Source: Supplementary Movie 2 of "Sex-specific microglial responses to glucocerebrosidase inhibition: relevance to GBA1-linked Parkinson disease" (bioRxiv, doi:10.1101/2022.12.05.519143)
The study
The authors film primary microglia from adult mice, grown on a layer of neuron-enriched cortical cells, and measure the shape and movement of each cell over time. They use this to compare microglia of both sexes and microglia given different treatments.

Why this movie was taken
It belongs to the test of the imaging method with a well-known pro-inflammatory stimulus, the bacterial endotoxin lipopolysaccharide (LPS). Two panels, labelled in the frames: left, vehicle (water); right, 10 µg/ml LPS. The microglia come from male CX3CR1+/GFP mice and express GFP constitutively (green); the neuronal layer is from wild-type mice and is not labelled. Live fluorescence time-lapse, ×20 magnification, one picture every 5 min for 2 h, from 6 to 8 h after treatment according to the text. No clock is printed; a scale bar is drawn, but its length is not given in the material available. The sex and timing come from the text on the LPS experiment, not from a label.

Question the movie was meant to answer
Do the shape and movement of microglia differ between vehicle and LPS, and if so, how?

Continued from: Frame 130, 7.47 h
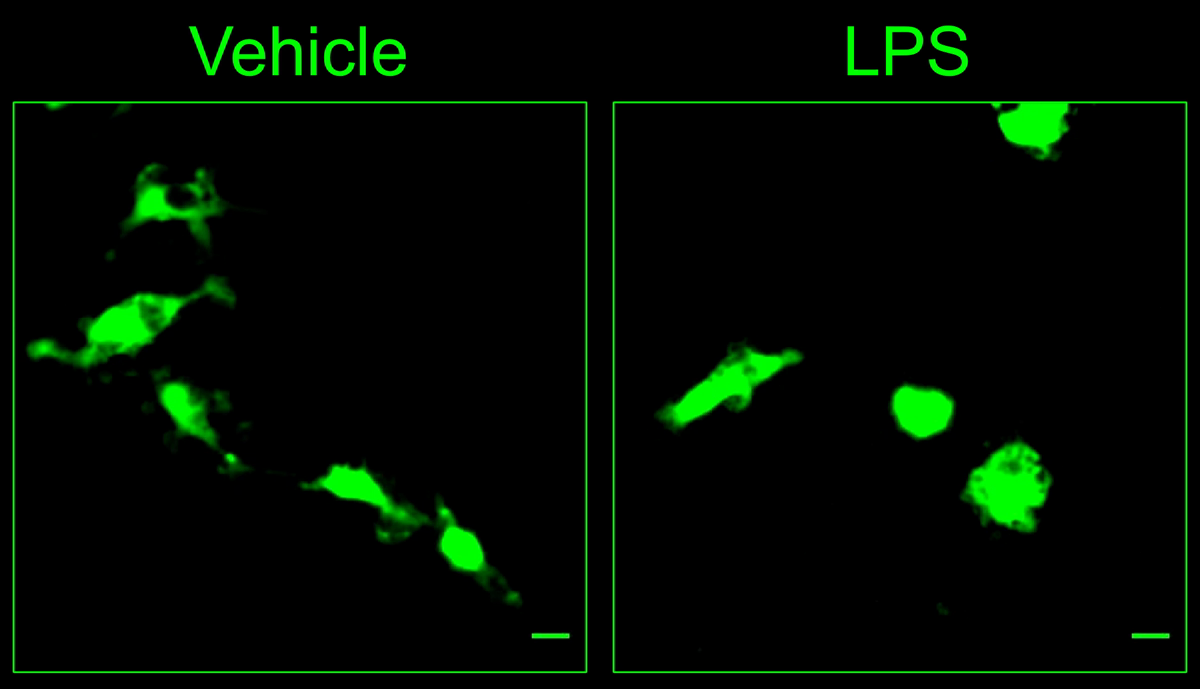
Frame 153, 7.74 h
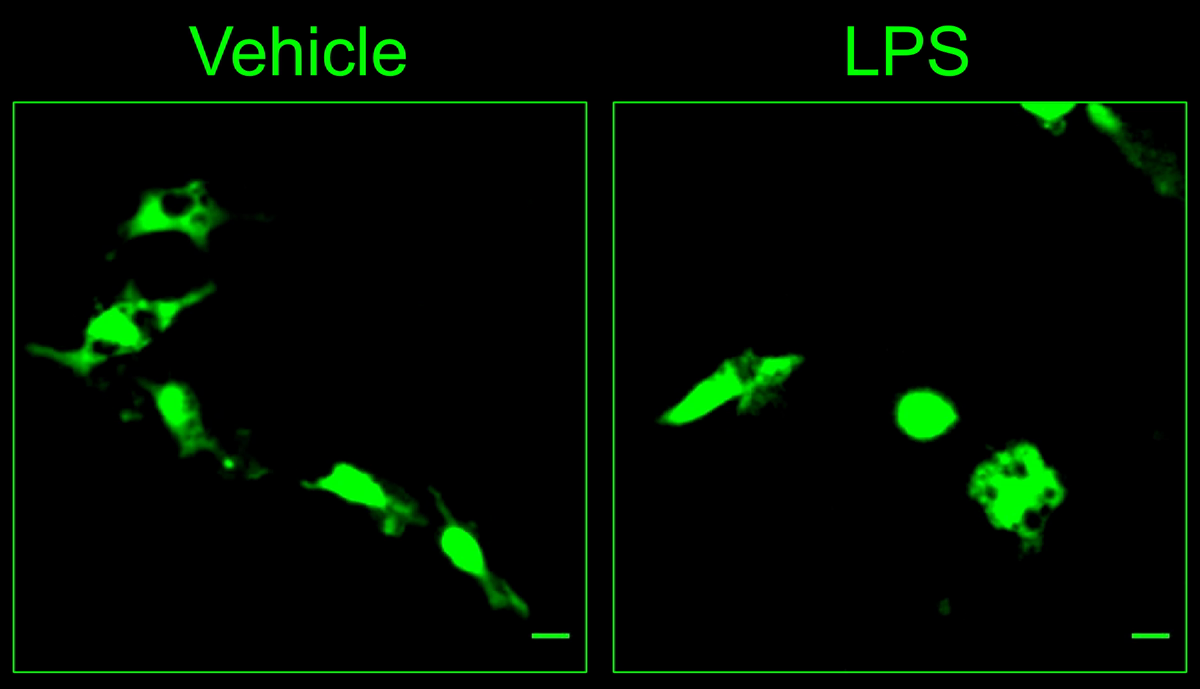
The broadest LPS microglion is nearly out of view, its rear creeping on by less than one scale-bar length over three intervals and trailing a small looped stub, probably a retracting tail or ruffle. This ends a long one-way advance: its rear has moved between four and five scale-bar lengths since 6.26 h, despite lobes thrown out on all sides, which is strong evidence of crawling by this one cell. A long GFP-positive structure, thick at one end and frayed at the other, appears beside it in the last five minutes. It could be an entering microglion or a process from the departing cell, whose connection would be hidden.

The lacy LPS cell holds two large GFP-free spaces, one near each end, at nearly the same places even as its rim turns ragged, while smaller holes come and go around them. The small ones fit macropinosomes or gaps in ruffles; the large ones look longer-lived, perhaps vacuoles. Its round neighbour becomes smoother, and the elongated cell ruffles one flank.

In vehicle, the second cell's process bends up to meet one from the uppermost cell, but both withdraw within five minutes, suggesting brief contact, or overlap. The dim space it has kept since about 6.9 h darkens and another opens at its rear, so laciness is not unique to LPS. The lowest cell re-extends both processes, reversing its earlier rounding.

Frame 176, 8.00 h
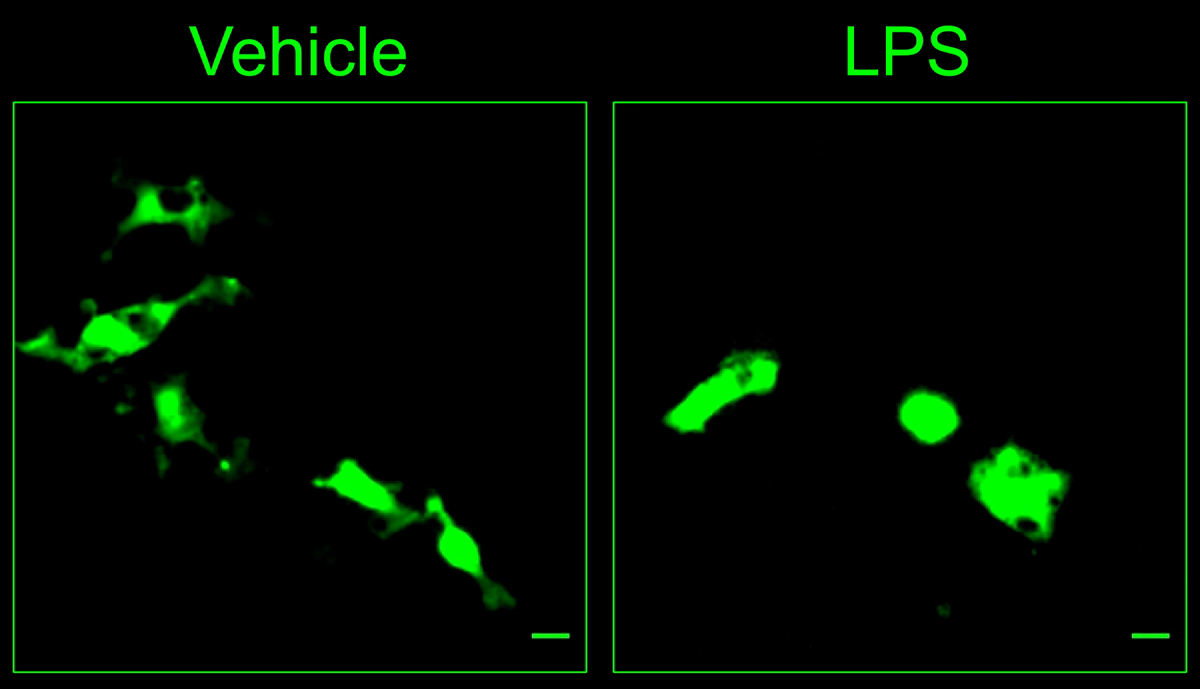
The broadest LPS microglion finishes leaving the field: a GFP-filled body remains at the edge in the next five-minute frame, then vanishes. That body sits where the long structure's thick end was, so it could be either one. A faint, striated band at least nine scale-bar lengths long, more than twice the elongated cell, appears for a single frame, probably a drifting cell or fragment smeared during acquisition rather than a process; the long structure may also have been something passing.

The remaining LPS cells mostly consolidate. The elongated cell absorbs its flank ruffles and ends blunt-tipped. The lacy cell closes many small holes, but the large space at its pole blurs for one frame and reopens in the same place, and the other large one shrinks without moving. The round cell bulges, elongates, then rounds up again in place.

In vehicle, the second cell's spaces fill in and reopen where they were as its processes lengthen. The lowest draws its upper process into a knob near its neighbour. By 8 h, vehicle cells remain more process-bearing and LPS cells more compact, but both remodel constantly. Only one LPS cell clearly travelled, while one vehicle cell drew its rear forward with its front in place, so this movie cannot establish an LPS effect on migration.

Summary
Microglia, brain-resident macrophages, reshape themselves probably through actin-driven protrusion and actomyosin contraction. Cytoplasmic GFP outlines them here without reporting activation. LPS is known to act through TLR4 and NF-κB, but the movie starts 6 h after treatment and misses the response's onset. At 6.00 h vehicle cells are mostly slender with processes, while three of four LPS cells are broad and compact. Both groups rework their edges within five minutes and often reverse the change.

In vehicle, the second cell from the top draws in by 6.26 h and stays compact until about 6.8 h, then regrows long processes through 8.00 h. Two linked bodies become one by about 7 h, and its rear keeps drawing forward until about 7.5 h while its front holds. In LPS, one cell rounds up around 6.5 h and remains nearly in place, and another alternates between lacy and filled. The elongated cell keeps switching active ends and finishes without its thin process. The broadest sets off at about 6.35 h, moves fastest until about 6.7 h, then creeps the same way and is gone by 8.00 h.

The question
The movie answers this partly for shape and hardly at all for movement. LPS microglia are more compact: solidity (cell area over that of its convex outline) averages about 0.86 against 0.73 in vehicle, and fluctuates less, by about 7% against 12%. A stricter outline narrows the gap to 0.86 against 0.79. This is the direction the study reports. The groups overlap: one LPS cell stays elongated, one vehicle cell is as solid as some LPS cells, and the vehicle second cell is stout at 6.26 and 6.79 h. Edges shift by roughly a tenth of a scale-bar length per five minutes in most cells of both groups; only the broadest LPS cell, early on, was clearly faster. That cell's rear moved between four and five scale-bar lengths by 7.74 h, while its three neighbours ended within one of where they began, as did most vehicle cells. With one small field each, few cells and no pre-treatment view, prior differences could explain the contrast.

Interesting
The vehicle second cell regrows processes along nearly the same line and to similar end points at 8.00 h as at 6.00 h, and several vehicle cells lie end to end throughout. In other work, rod microglia form such trains beside neuronal processes [PMC4022629], and in culture LPS turns them amoeboid within 30 minutes [PMC4917827]. Unlabelled neurites or retained adhesions may guide the vehicle cells. Confidence is low. Labelling neurons and comparing regrowth paths with neurite positions, or with cultures lacking neurons, would test this.

Microglia in both groups hold two kinds of GFP-free space. Small holes in the lacy LPS cell turn over within minutes, but a large one at its pole recurs through most of the movie and shifts with the cell. The uppermost vehicle cell keeps one throughout and the second has one from about 6.9 h. Macrophage macropinosomes shrank to about a fifth of their volume within ten minutes [PMC9203271], so the lasting spaces are more likely vacuoles or phagosomes, though the large LPS one sometimes opens at the edge like a gap. The difference in persistence is fairly clear, the identities are not. Fluorescent dextran, a membrane dye and the macropinocytosis inhibitor EIPA could separate them.

Two vehicle bodies joined by a thin link at 6.00 h become a rod by 6.79 h and one body by 7.22 h. One cell gathering its cytoplasm is moderately likely; overlap or fusion remain possible. A nuclear dye and two-colour mixed microglia would distinguish these.

